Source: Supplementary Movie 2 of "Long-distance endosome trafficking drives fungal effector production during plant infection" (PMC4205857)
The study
The authors film early endosomes in the corn smut fungus Ustilago maydis infecting maize, and test whether their movement matters for infection and for the production of secreted effector proteins.

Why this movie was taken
It is part of the basic description of early endosomes in otherwise unperturbed invading hyphae. One hyphal cell is shown on infected maize leaf tissue, 1 day after infection (SG200 background strain, no block of endosome movement). Green is photo-activatable GFP fused to Rab5a, an early endosome marker that becomes visible after 405 nm light; red is mCherry-histone 4, marking the nucleus. The strain also carries Cmu1-mCherry, an effector fusion, in the red channel. The circle labelled "405nm laser" in the first frame marks the photo-activated area, which the paper places at the invading tip. Single panel, spinning disc confocal. The printed clock runs from 00.000 to 29.427, read as seconds, about 0.2 s per frame. Scale bar 10 µm.

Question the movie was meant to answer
After photo-activation, do the labelled early endosomes move, and if so in which direction and how far relative to the nucleus?

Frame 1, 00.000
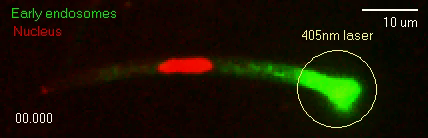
The fungus is an invading hyphal cell on maize, with a single elongated nucleus (mCherry-histone 4) lying between its rear and its invading tip. Early endosomes carry the GTPase Rab5a and sort material taken up from the plasma membrane. In other work on *U. maydis* hyphae, kinesin-3 and dynein carry these endosomes both ways along microtubules (PMC4148197), fast enough to cross tens of micrometres within a minute or so. They could therefore link the tip, where the fungus meets its host and secretes effectors, with the distant nucleus. Photo-activation tests this by marking only the Rab5a at the tip, so that bright endosomes appearing later near or beyond the nucleus should mostly have come from there.

At the start, activated Rab5a saturates the image throughout the tip, and haze spreads beyond the cell's outline. The tip's apparent width of about 9 µm is therefore probably glare and not evidence for an appressorium. Single endosomes cannot be resolved, and some of the signal may be Rab5a free in the cytosol. It drops sharply near the edge of the activated area, about 15 µm from the nucleus. The fainter, grainy signal between there and the nucleus, and weaker still behind it, could be early-moving endosomes, stray activation or background; one frame cannot show movement. The mCherry-channel speck at the rear might be Cmu1-mCherry, but its identity is uncertain.

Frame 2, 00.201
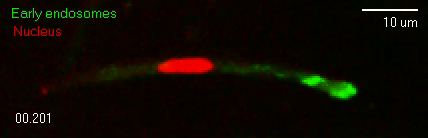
The Rab5a pool at the tip now resolves into two dense patches about 5 µm apart, one at the apex and one just behind it, probably clusters of early endosomes. The tip itself is narrow and rounded, about 2.5 µm across. The apical patch is brightest along one side and the front, so the endosomes may be crowded around a vacuole or other organelle, though this is a guess.

Transport cannot explain so large a change: at a typical 2 µm/s or so, an endosome covers only about 0.4 µm in 0.2 s. Spreading cytosolic Rab5a should have brightened the neighbouring hypha, which instead dimmed to about a quarter. More likely, the first frame was flooded by light from the activation pulse.

No bright endosome has visibly left the tip. The rear patch ends about 16 µm from the unmoved nucleus, and the weak grains between them persist, their origin still unresolved. This frame is the better baseline for judging movement.

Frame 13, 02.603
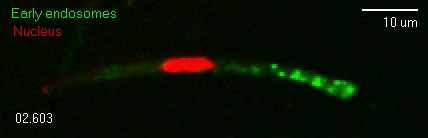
Early endosomes are leaving the invading tip toward the nucleus. The rear patch breaks into discrete Rab5a spots, confirming that it was a cluster, and they spread rearward in a loose file. The foremost spot advances steadily by about 3.5 µm between roughly 1 and 2 s, with others following at similar speed. This exceeds the 2 µm/s I quoted, though too little to rescue transport as the cause of the first frame's change.

Compact spots moving directionally at this speed suggest motor transport rather than diffusion. Dynein is the likely motor, because in other *U. maydis* hyphae microtubule plus ends face the tip and dynein carries endosomes away from it.

The apical pool dims and becomes grainy around a darker interior, as expected if endosomes disperse, though bleaching may contribute. Bright spots now reach about 11 µm from the nucleus and a fainter one about 7 µm. None has visibly reached it, and the rear hypha is unchanged.

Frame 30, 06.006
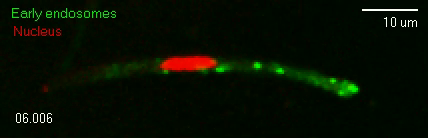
Early endosomes from the invading tip now reach the nucleus, and one slips past most of it. A faint Rab5a spot, first clear about 2 µm in front, runs along one flank of the nucleus almost to its rear end, about 11 µm in under 3 s. It may have come from the fainter signal already ahead of the file, so its origin at the tip is likely but unproven. Brighter spots follow rearward at roughly 3 µm/s, and some now lie at the front of the nucleus, so the nucleus is not an obvious barrier.

Export is not strictly one-way, even now. At about 4.2 s two overlapping Rab5a spots in the remains of the rear patch separate: one runs rearward, the other about 2.5 µm tipward by 5.2 s, toward the apical cluster.

This fits microtubule tracks running between nucleus and cell edge. Dynein probably drives departure, but endosomes in *U. maydis* hyphae are carried along an antiparallel microtubule array (PMC5415202), so kinesin-3 could also carry some rearward further back.

The former rear patch has emptied into a diffuse haze, perhaps cytosolic Rab5a, while a cluster persists at the apex. No bright endosome is yet clearly behind the nucleus.

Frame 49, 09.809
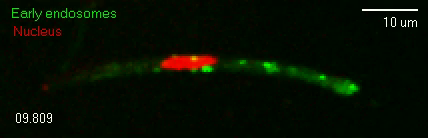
Early endosomes now run both ways between the invading tip and the nucleus. The faint Rab5a spot seen alongside the nucleus moves on at about 4 µm/s to roughly 4 µm behind it by 7.2 s. A brighter one reaches the nucleus's rear edge at 8.6 s, overshoots by about 1 µm and starts back toward the flank by 9.4 s. Another, traceable to the rear patch at about 3 µm/s, overlaps the nucleus and continues rearward, presumably over its surface rather than inside. The rear hypha has not visibly filled.

Traffic also turns round in front of the nucleus. Arriving endosomes crowd there from about 7 s, and at least two Rab5a spots then leave tipward at 4–5 µm/s. The first meets a second group coming from the tip at about 9.8 s, mid-hypha.

That group's leading endosomes run rearward at about 3 µm/s. A follower creeps after them, then reverses at about 8.9 s and runs back tipward at about 3.5 µm/s. Such turns in mid-hypha, away from any visible obstacle, suggest a change of motor (probably dynein to kinesin-3) or of track; neither was imaged. The apical cluster shrinks into haze, consistent with export plus bleaching.

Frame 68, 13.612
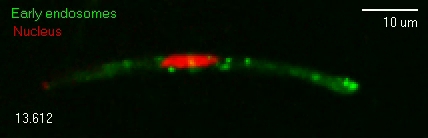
Early endosomes travel both ways, and arrivals now feed the tip. The follower that reversed reaches the apical region by about 10.9 s. The endosome that left the nucleus's front meets the second group's leaders, most likely passes them because both keep their speed, and runs on at about 5 µm/s to the tip region by about 12.5 s. The apical cluster then regains bright spots. Bleaching cannot cause that, so returning endosomes probably help, though local clustering or focus could too. Kinesin-3 is the likely motor, since in other hyphae endosomes are handed to dynein at plus ends near the tip (PMC4148197).

The endosome that overlapped the nucleus runs on about 12 µm rearward, nearly stalling at the nucleus's rear edge before speeding up to about 4 µm/s. It ends about 6 µm behind, the first bright Rab5a spot clearly to pass the nucleus, with a fainter one running just ahead. It can be followed back into the activated area, overlapping only neighbours from the same patch as it left, so its tip origin is well supported.

The endosome that turned behind the nucleus creeps about 3 µm tipward along the rear flank and stalls. Others pause in front of the nucleus, while a bright one probably shuttles around its front edge. Such pauses and turns suggest motor switching or track changes.

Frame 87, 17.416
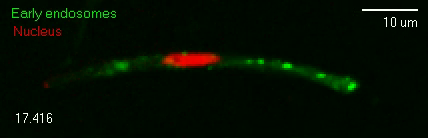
Early endosomes now clearly run both ways, and those from the front travel well behind the nucleus. The Rab5a spot on the nucleus's rear flank leaves rearward at about 2.5 µm/s, to some 4 µm behind by 16.2 s. Others already ahead reach about 12 µm behind around 14.8 s, then at least some seem to gather in a hazy patch 7–8 µm behind. None visibly reaches the hypha's rear end, so that patch may be a pausing or turning zone.

Two endosomes waiting in front of the nucleus set off tipward, while others leave the tip region at about 3 µm/s. They meet mid-hypha near 16.2 s and apparently pass, so identities are less certain there, but opposing traffic suggests separate tracks or room to pass on one.

Another endosome leaves the nucleus's front edge tipward at 4–5 µm/s, strengthening the case for return traffic, probably by kinesin-3. Such returns could help sustain the apical cluster, which stays bright.

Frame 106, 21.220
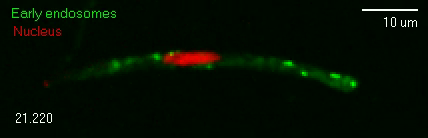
The hypha keeps early endosomes moving in both directions, with pauses at its tip and around its nucleus. From about 18.6 s, at least two Rab5a spots run from mid-hypha to the nucleus's front flank at roughly 3–4 µm/s.

Near the tip, a bright endosome leaves rearward at about 4.4 µm/s from 19.4 s while a slower one follows along the opposite side. At 20.0 s the faster one seems to meet a tipward endosome, briefly making one larger spot, and two spots then separate. Passing best fits their steady speeds, but fusion with splitting, or mutual reversal, cannot be excluded. The separate paths favour more than one microtubule track.

Endosomes slow around the nucleus: one creeps about 2 µm rearward along its flank, and another stays parked just behind it from 19.4 s, perhaps awaiting motor engagement. Further back, the hazy patch loosens into streaks and spots, so it was probably a transient gathering. The apex still holds a bright cluster, so outgoing traffic has not emptied it.

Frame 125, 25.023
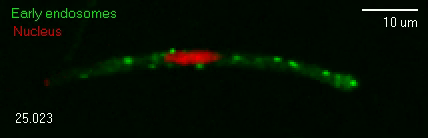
Early endosomes keep crossing the whole hypha, and the nucleus is now passed on both flanks. Of two Rab5a spots that had reached its front flank, one runs about 9 µm rearward at some 2.5 µm/s and emerges just behind it. The other waits about a second, then returns tipward from about 22.4 s at 4–5 µm/s. On the opposite flank, an endosome leaves the hazy patch behind the nucleus at about 22.8 s and runs some 8 µm tipward onto the nucleus at about 3.5 µm/s. It most likely passes the endosome parked at the rear edge, where a spot remains, though the two overlap briefly and could have changed roles.

The bright mid-hypha pair runs rearward at about 3–5 µm/s. The leader dims, crosses the tipward endosome at about 23.2 s and continues along the nucleus's flank. The follower crosses the same endosome at about 24.0 s and nears the nucleus. Steady speeds through both meetings favour passing. Another endosome leaves the tip region slowly, then reaches about 4 µm/s, as if engaging motors more fully, and a second sets off behind it; the same tipward spot approaches them at about 5 µm/s.

A faint endosome runs rearward to about 14 µm behind the nucleus, so the hazy patch there is not a strict turning point. The apical cluster persists.

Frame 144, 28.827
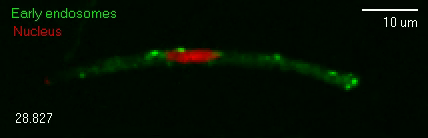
Early endosomes still trade places between tip and rear, and several turn round behind the nucleus. One Rab5a spot runs tipward from mid-hypha for about 11 µm at some 3.6 µm/s, meeting two rearward endosomes in turn. Each time the pair briefly looks like one spot, then separates with little change of course, which strengthens passing over fusion or mutual reversal.

On one flank, the endosome that had just emerged behind the nucleus stops about 5 µm behind it, turns at about 25.8 s and comes back along the same flank at about 4.5 µm/s. It overlaps a rearward endosome, which itself ends some 5 µm behind. On the other flank, one endosome runs rearward at nearly 4 µm/s against a bright one arriving from the rear. That one slows from over 4 to below 2 µm/s at the nucleus's rear edge, where identities blur, so crowding, a motor switch or a track change could explain it.

The faint endosome far behind gets to within about 3 µm of the rear speck, some 18 µm behind the nucleus, turns at about 27.8 s and runs tipward at 3–4 µm/s. It may have switched motors or run out of track. Rab5a spots remain at the apex, where arrivals probably offset departures. Long-range exchange past the nucleus is therefore clear, but whether endosomes carry signals or support effector production is not tested here.

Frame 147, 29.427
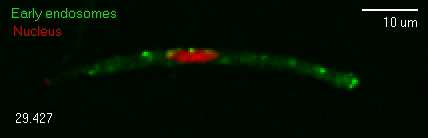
Early endosomes are still moving both ways in the last 0.6 s, including far behind the nucleus. The Rab5a spot that turned near the rear speck keeps running tipward at about 2.7 µm/s, ending some 8 µm from the speck. Its run is unbroken since the turn, so a return from the far rear is well supported, whether by a motor switch or a track change.

At the nucleus, one endosome continues tipward along the flank but slows from over 4 to below 2 µm/s, while another, on the other flank, leaves the nucleus's front tipward at over 4 µm/s. Fainter ones edge onto the nucleus from both ends, and the one already behind it keeps going rearward at about 2.7 µm/s. In front, a tipward endosome at roughly 5 µm/s and a rearward one at 3.3 µm/s close from about 10 to 5 µm apart, without meeting before filming stops.

Labelled endosomes thus travel well past the nucleus and in both directions. The apex still holds Rab5a, probably through balanced arrivals and departures.

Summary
The invading hypha moves early endosomes over long distances between its tip and the cell rear. Photo-activation marked Rab5a at the tip, though the first frame is largely glare; by 0.2 s two dense patches were resolved. From about 0.5–1 s, the rear patch broke into endosomes running toward the nucleus, about 25 µm from the tip, at roughly 3 µm/s. A faint one passed along the nucleus by 6–7 s, and a bright one, traceable to the activated tip, lay about 6 µm behind it at 13.6 s.

Traffic was two-way early on. One endosome ran a short way tipward at 4–5 s, and from about 7–9 s others turned in front of the nucleus or in mid-hypha and ran tipward, reaching the tip region by 11–12.5 s. Opposing endosomes met repeatedly from 9.8 s and apparently passed. Endosomes used both flanks of the nucleus, paused beside it, and still ran both ways at 29.4 s. Such directed runs at 2.5–5 µm/s fit motor transport on microtubules, in other hyphae by dynein and kinesin-3 (PMC4148197); neither motors nor tracks were imaged here. The apex dimmed but kept endosomes throughout, probably because arrivals partly offset departures and bleaching.

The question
Yes, labelled early endosomes move: first mainly from the tip toward the nucleus (02.603), then clearly in both directions (by 09.809). They reach the nucleus by about 6 s (06.006) and travel beyond it. A bright one is about 6 µm behind at 13.612 and a faint one about 14 µm behind at 25.023. That faint one comes within about 3 µm of the rear speck, some 18 µm behind the nucleus, then turns back at about 27.8 s.

The movie answers direction and travel from the tip to beyond the nucleus clearly. The bright endosome at 13.612 can be followed back into the activated area, about 31 µm of travel from there allowing for overlap with neighbours from the same patch. It answers only partly how much further tip-derived endosomes go. Faint signal lay around and behind the nucleus from the start, and the endosome nearest the rear was not followed from the tip, so its tip origin is likely, not proven. Function is not tested.

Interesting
1. Endosomes often pause, slow or turn round beside the nucleus (7–9, 13.6, 19.4–25 and 25.8–29 s). They might exchange cargo or signals there, switch motors, or simply be crowded in a narrow gap. The pauses and turns are fairly certain, their meaning is not. Imaging tagged microtubules and motors, and comparing pauses in equally narrow hypha without a nucleus, would separate these.

2. Opposing endosomes meet and separate with little change of speed (9.8, 16.2, 20.0 and 23–29 s), suggesting separate tracks or room to pass on one. I am moderately sure they pass, but brief fusion or mutual reversal remains possible. Activating two distinguishable Rab5a populations at opposite ends, with labelled microtubules, would show it.

3. The apex keeps a Rab5a cluster despite continued export, and regains bright spots around 13 s, just after endosomes are seen arriving. It may be a reservoir where endosomes turn round, or also be replenished by local endocytosis. Persistence and arrivals are clear, the balance a guess. Activating Rab5a far from the tip, bleaching the apex and blocking kinesin-3 or endocytosis would test it.

